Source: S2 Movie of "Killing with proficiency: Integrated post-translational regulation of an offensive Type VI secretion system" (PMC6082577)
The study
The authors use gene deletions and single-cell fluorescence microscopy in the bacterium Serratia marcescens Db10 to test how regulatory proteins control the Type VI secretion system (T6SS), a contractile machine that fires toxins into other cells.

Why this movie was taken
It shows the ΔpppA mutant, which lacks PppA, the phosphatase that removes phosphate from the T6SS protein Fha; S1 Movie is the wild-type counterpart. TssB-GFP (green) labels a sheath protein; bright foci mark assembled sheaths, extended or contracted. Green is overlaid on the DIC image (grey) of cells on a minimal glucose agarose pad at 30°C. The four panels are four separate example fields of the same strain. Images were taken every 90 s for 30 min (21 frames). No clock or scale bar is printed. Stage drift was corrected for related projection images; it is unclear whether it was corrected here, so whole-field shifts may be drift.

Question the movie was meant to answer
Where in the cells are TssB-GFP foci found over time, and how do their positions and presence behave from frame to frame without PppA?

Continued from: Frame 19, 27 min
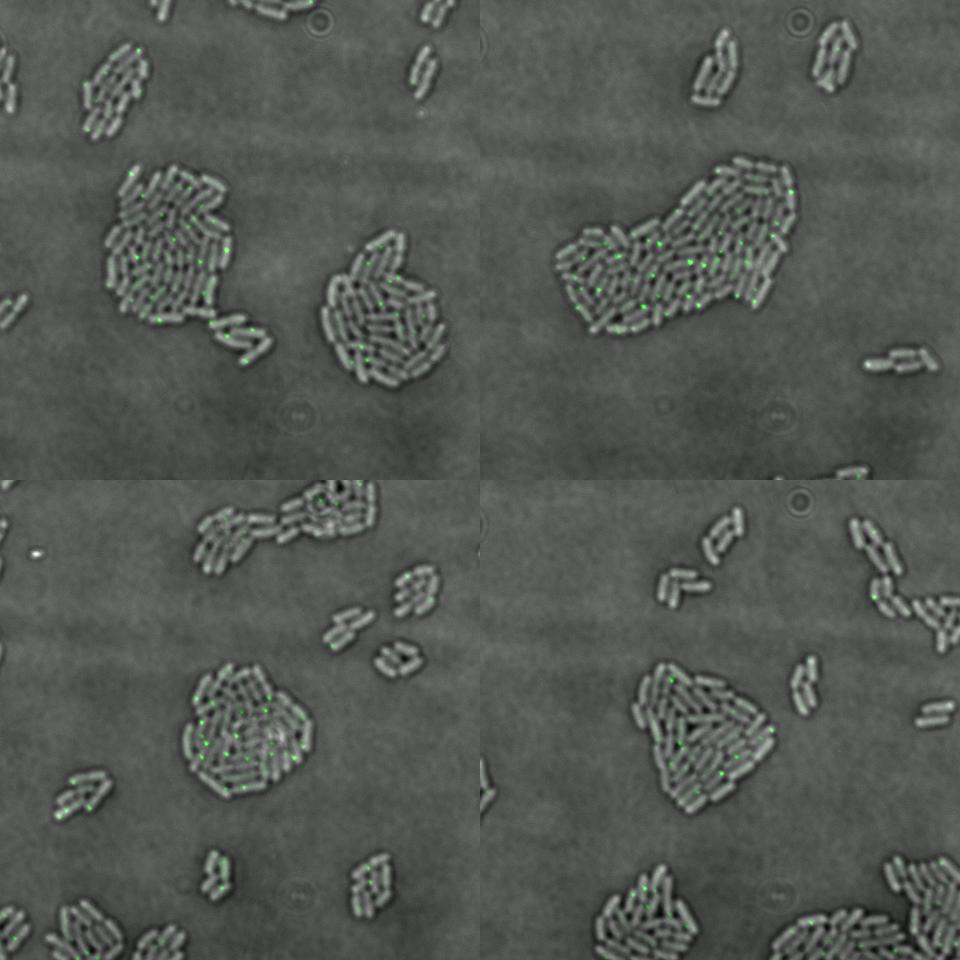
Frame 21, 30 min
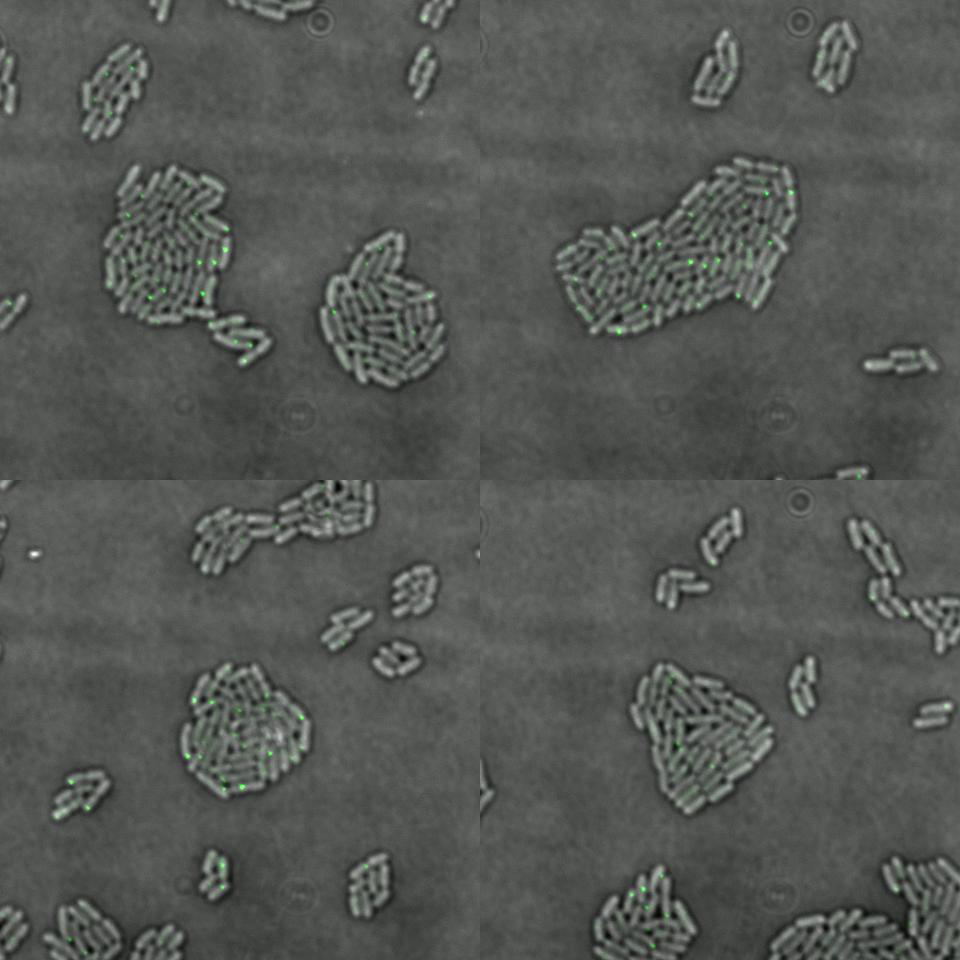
Without PppA, cells are still dismantling and rebuilding sheaths when the movie ends, often at places used before. On one flank of the round colony, a TssB-GFP focus present at 27 min is lost at 28 min, and a bright one is back at nearly the same spot by 30 min. The notch cell of the elongated colony does the same, losing its focus at 28 min and regaining it by 30 min. Both probably reflect renewed assembly on a retained base complex. The round colony's interior foci largely fade, while a focus on its lower edge brightens in place.

The arrow-shaped group ends with two foci, the upper arm having brightened again by 28 min, but the tail cell's focus gives way to diffuse cell-body signal by 30 min, consistent with ClpV returning subunits to the soluble pool. In the elongated colony, the far-flank focus and a central interior one hold while others go. The large colony's protruding cell loses its focus gradually, faint at 28 min and gone at 30 min, and bright foci return on that colony's lower flank at spots that had been occupied before 27 min.

Persistent Fha phosphorylation, expected here, therefore does not prevent turnover or confine every cell to one site, but repeated use of the same sites is the prominent pattern.

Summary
Serratia marcescens* anchors each T6SS in its envelope, builds a TssB-TssC sheath and fires by contracting it. From other work, ClpV then recycles the subunits, PpkA phosphorylation of Fha promotes assembly, and PppA reverses it. Without PppA, cells still assembled sheaths at 0 min, as TssB-GFP foci in large colonies and small groups. By 4 min some foci had gone and others had formed, and the mixture continued to 30 min.

Many sites recurred after a gap: the small chain's outer-pole focus was lost at 6 min, back by 8 min, absent at 16–18 min, back at 20 min and gone from 21 min. The tip linking two groups emptied at 6–8 min and refilled at 9 min. Some cells changed place, as when the trailing group's outermost cell showed a focus at the opposite pole at 10 min, then at its first pole again by 12 min. In one short cell, the body brightened as its focus was lost (14–16 min), fitting return of sheath protein to a soluble pool. Bright foci fell about fivefold over the movie, but they fell at least as steeply in the wild-type movie. The colonies barely grew. Contraction was never resolved, and Fha phosphorylation was not measured but inferred from the genotype.

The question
ΔpppA cells place TssB-GFP foci near poles, along cell edges and sometimes at mid-cell, in colony interiors and at margins (0 min). Presence is dynamic: many foci vanish or appear between frames (26 to 27 min). Position is strongly conserved: over the first minutes about two-thirds of the brightest foci have a focus within a third of a cell width 90 s later (67%), and nearly as many 3 min later (64%). In the wild-type movie the values are 31% and 20%. Across the movie, about half of the foci that newly light up do so where one had been two or three frames earlier, against about a fifth in wild type and a few per cent expected by chance. The mutant thus keeps or revisits sites much more than wild type, although some cells still switch (9 to 12 min). This agrees with later accounts that T6SS orientation stays fixed without PppA while firing repeats (PMC10618060) and that PppA is needed to re-orient and distribute the machines (PMC10482370). Sampling every 90 s cannot separate a long-lived sheath from rapid refiring at one base, but sites that empty and refill favour rebuilding. Wild-type cells dim faster and are displayed with different scaling, so the exact ratios are approximate.

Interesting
1. Single sites flicker rather than simply persist. The arrow-shaped group shows foci at the same three positions again and again, with its upper arm fading at 14–15, 22–24 and 27 min and returning each time. Retained envelope complexes that seed successive sheaths are likely (moderate confidence); sheaths tilting or moving out of focus are possible. Imaging every few seconds with a labelled baseplate or membrane-complex protein, plus ClpV, would distinguish them.

2. Bright foci decline in both strains, and the diffuse cell-body signal in the mutant falls too. Bleaching is therefore the likeliest cause, rather than loss of PppA; light stress or slowed growth could add to it, since neither strain enlarged much. Whether assembly itself falls is unknown (low confidence). Fewer exposures, z-stacks and a constitutive GFP control would test this.

3. A cluster of adjacent foci beside the triangular colony's gap lights up repeatedly at nearly the same spots, including at 0, 8, 16–18 and 26 min, with dim spells at 6 and 20–21 min. Adjacent cells may each hold a retained site, or one cell several machines (low confidence). Neighbours triggering each other is possible but not shown. Membrane labelling, faster imaging and a test of timing between adjacent foci, with a firing-defective mutant, could decide.

